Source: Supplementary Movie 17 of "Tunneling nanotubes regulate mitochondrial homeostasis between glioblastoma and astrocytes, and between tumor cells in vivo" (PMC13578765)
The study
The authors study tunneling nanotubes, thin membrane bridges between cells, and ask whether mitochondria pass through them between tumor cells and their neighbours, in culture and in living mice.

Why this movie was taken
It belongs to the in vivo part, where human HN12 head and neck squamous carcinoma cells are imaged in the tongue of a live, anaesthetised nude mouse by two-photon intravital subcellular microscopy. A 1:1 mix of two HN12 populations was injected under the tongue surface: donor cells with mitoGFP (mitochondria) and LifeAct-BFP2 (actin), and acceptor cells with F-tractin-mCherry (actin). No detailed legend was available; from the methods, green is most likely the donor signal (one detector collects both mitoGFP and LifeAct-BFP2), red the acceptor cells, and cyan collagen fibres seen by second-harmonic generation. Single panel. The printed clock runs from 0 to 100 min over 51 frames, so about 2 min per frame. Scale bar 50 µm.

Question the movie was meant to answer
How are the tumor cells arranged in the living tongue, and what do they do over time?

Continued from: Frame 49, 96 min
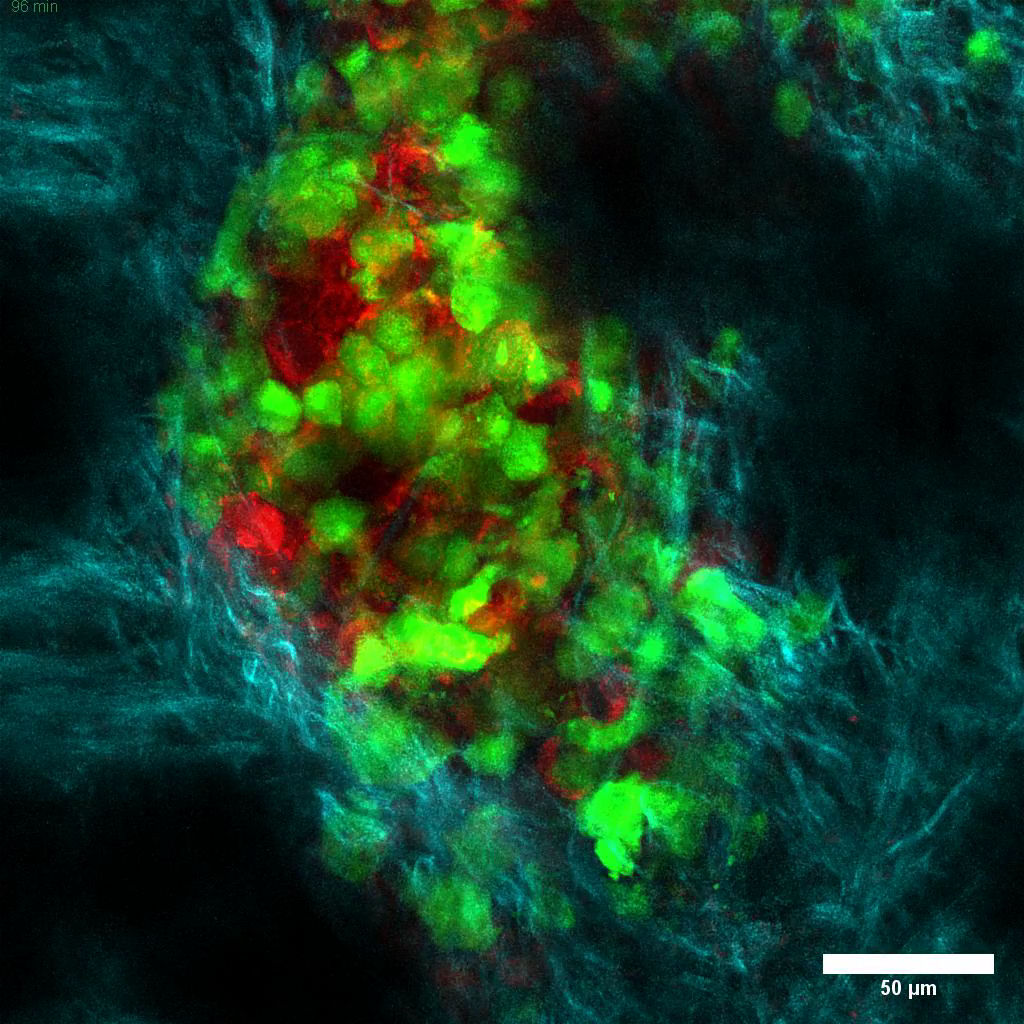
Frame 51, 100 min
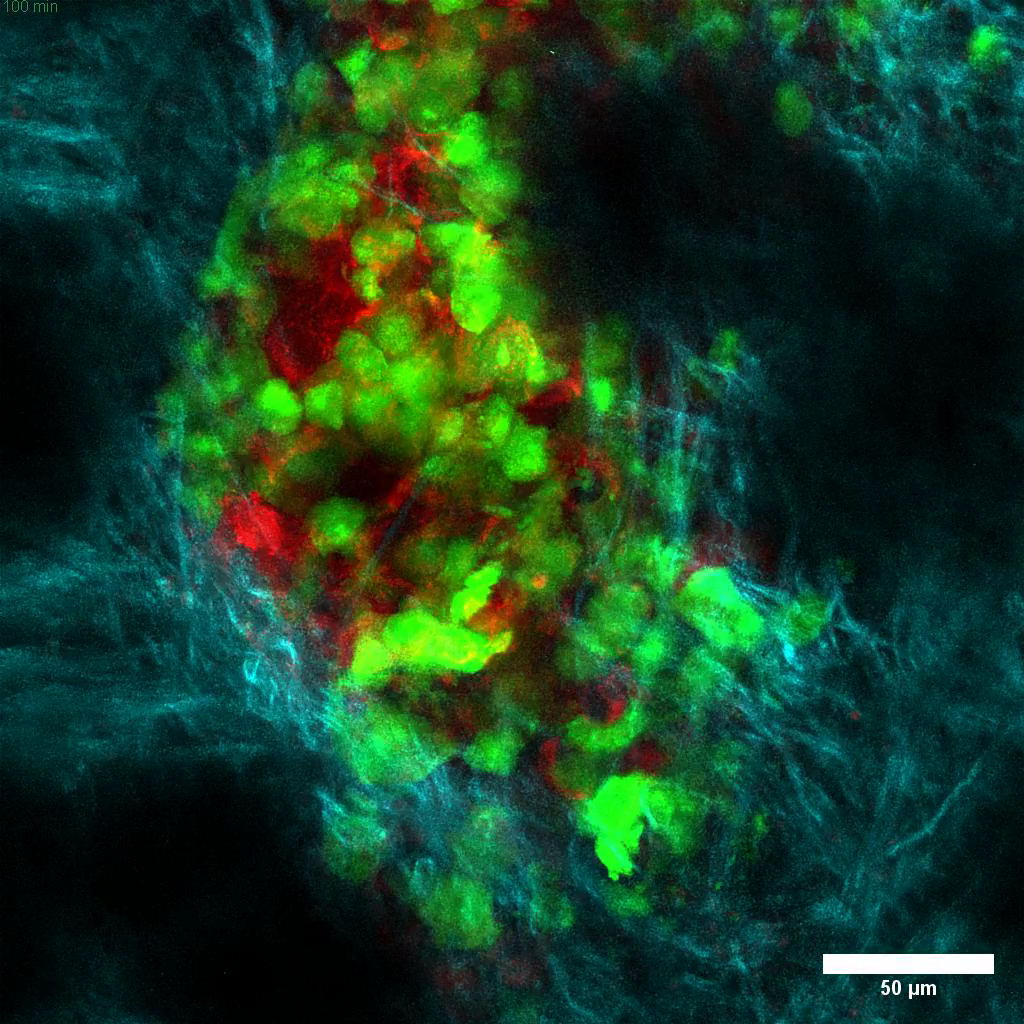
The carcinoma nest ends the recording in the same packed arrangement: over these last 4 minutes donors and F-tractin acceptors keep their neighbours, the arc-shaped acceptor stays open around its donor, and no cell advances into the collagen.

The flank acceptor's F-tractin signal and the collagen over it stay about the same. Fine fibres across the upper acceptor sharpen and another strand comes into view beside it, while collagen elsewhere is unchanged; this is probably a small local change of focus and not remodelling within minutes. The small donor of the lower pair gains a stepped edge only in the last image, probably from breathing or pulse during the scan rather than protrusion.

Over 100 minutes, then, the two populations stay mixed and in broad contact but essentially non-migratory, probably restrained by adhesion, crowding and surrounding collagen. Such lasting contact would give any bridge time to work, but this movie resolves neither a nanotube nor mitochondrial passage, and cannot exclude thin bridges or slower invasion.

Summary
HN12 carcinoma cells form a crowded nest within the collagen of the mouse tongue. Donors (mitoGFP plus LifeAct-BFP2) and F-tractin acceptors are intermingled and pressed together, with looser cells among fibres at the lower end. Adhesion, crowding and collagen probably limit movement, though none was tested. From 0 to 100 min, the trackable core cells, the lower donor pair and the arc-shaped acceptor keep their relative places. Cells and collagen drift the same way, by about 9 µm on average, mostly between 28 and 82 min. The upper core moves 10–13 µm and the collagen on one flank only 4–6 µm; because the shift varies smoothly from place to place, tissue deformation or a tilted section fits better than crawling. Donors below the nest brighten by 54 min and the flank acceptor looks fuller by 82 min, while the large upper donor resolves into several packed cells. Fibres fade and sharpen over the same period, so these changes mostly suggest a changing depth. That also limits the evidence for stillness: cells entering or leaving the section cannot be followed throughout. The one clear individual movement is a small donor body that jumps 5–6 µm along a fibre in the first 2 min, then moves no further along it and is lost into a brightening cluster by about an hour.

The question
The movie answers this partly. The arrangement is clear: at 0 min donors and acceptors already share a compact, mixed nest bordered and crossed by collagen, and the 28 and 54 min frames show separate rounded cells in close contact. Over time the cells mostly stay put. Comparing 0, 54 and 100 min shows the core donors, lower pair and arc-shaped acceptor retaining their neighbours while the tissue drifts. No convincing migration of nest cells, division or neighbour exchange appears, although depth change could hide some, and invasion over hours or days lies beyond this recording. Tunneling nanotubes and mitochondrial passage are neither resolved nor excluded, because cells overlap and the donor detector mixes mitochondria with actin. The one narrow link seen, between two donors, is largely collagen signal.

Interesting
Two contacts at the nest's lower end look like partial wrapping. An arc-shaped acceptor is hollow until 28 min, gains donor signal in its concavity mainly between 42 and 54 min, then stays unchanged and open to 100 min. Nearby, a donor that began as a block fits as a crescent under a rounded acceptor by 82 min. Tight packing seen at a new depth is likeliest. Entosis, in which one epithelial cancer cell enters another through cadherin adhesion and its own Rho/ROCK-driven contraction [PMC12524069], is a low-confidence guess; z-stacks with a membrane label and longer imaging would test it.

Some donors, such as the lower pair and the cluster below it, look evenly filled, with no clear dark nucleus, at 54–100 min. Detector saturation, LifeAct-BFP2 or cell overlap could explain this, as could injured, rounded cells. In a more magnified movie from this study, mitochondria appear as separate spots and threads and a thin bridge is visible, so the even filling may reflect how this nest was imaged. I am confident of the appearance but not the cause. Separate GFP and BFP2 detection, lower gain, and nuclear and viability dyes would help.

The nest borders large regions with almost no collagen signal, which few labelled cells occupy in any frame. These might be muscle, or areas where signal is lost; tumor cells could be following the connective tissue around muscle bundles. Confidence is low to moderate. Muscle and vessel labelling, with deeper stacks over several days, would tell whether the cells avoid these regions.

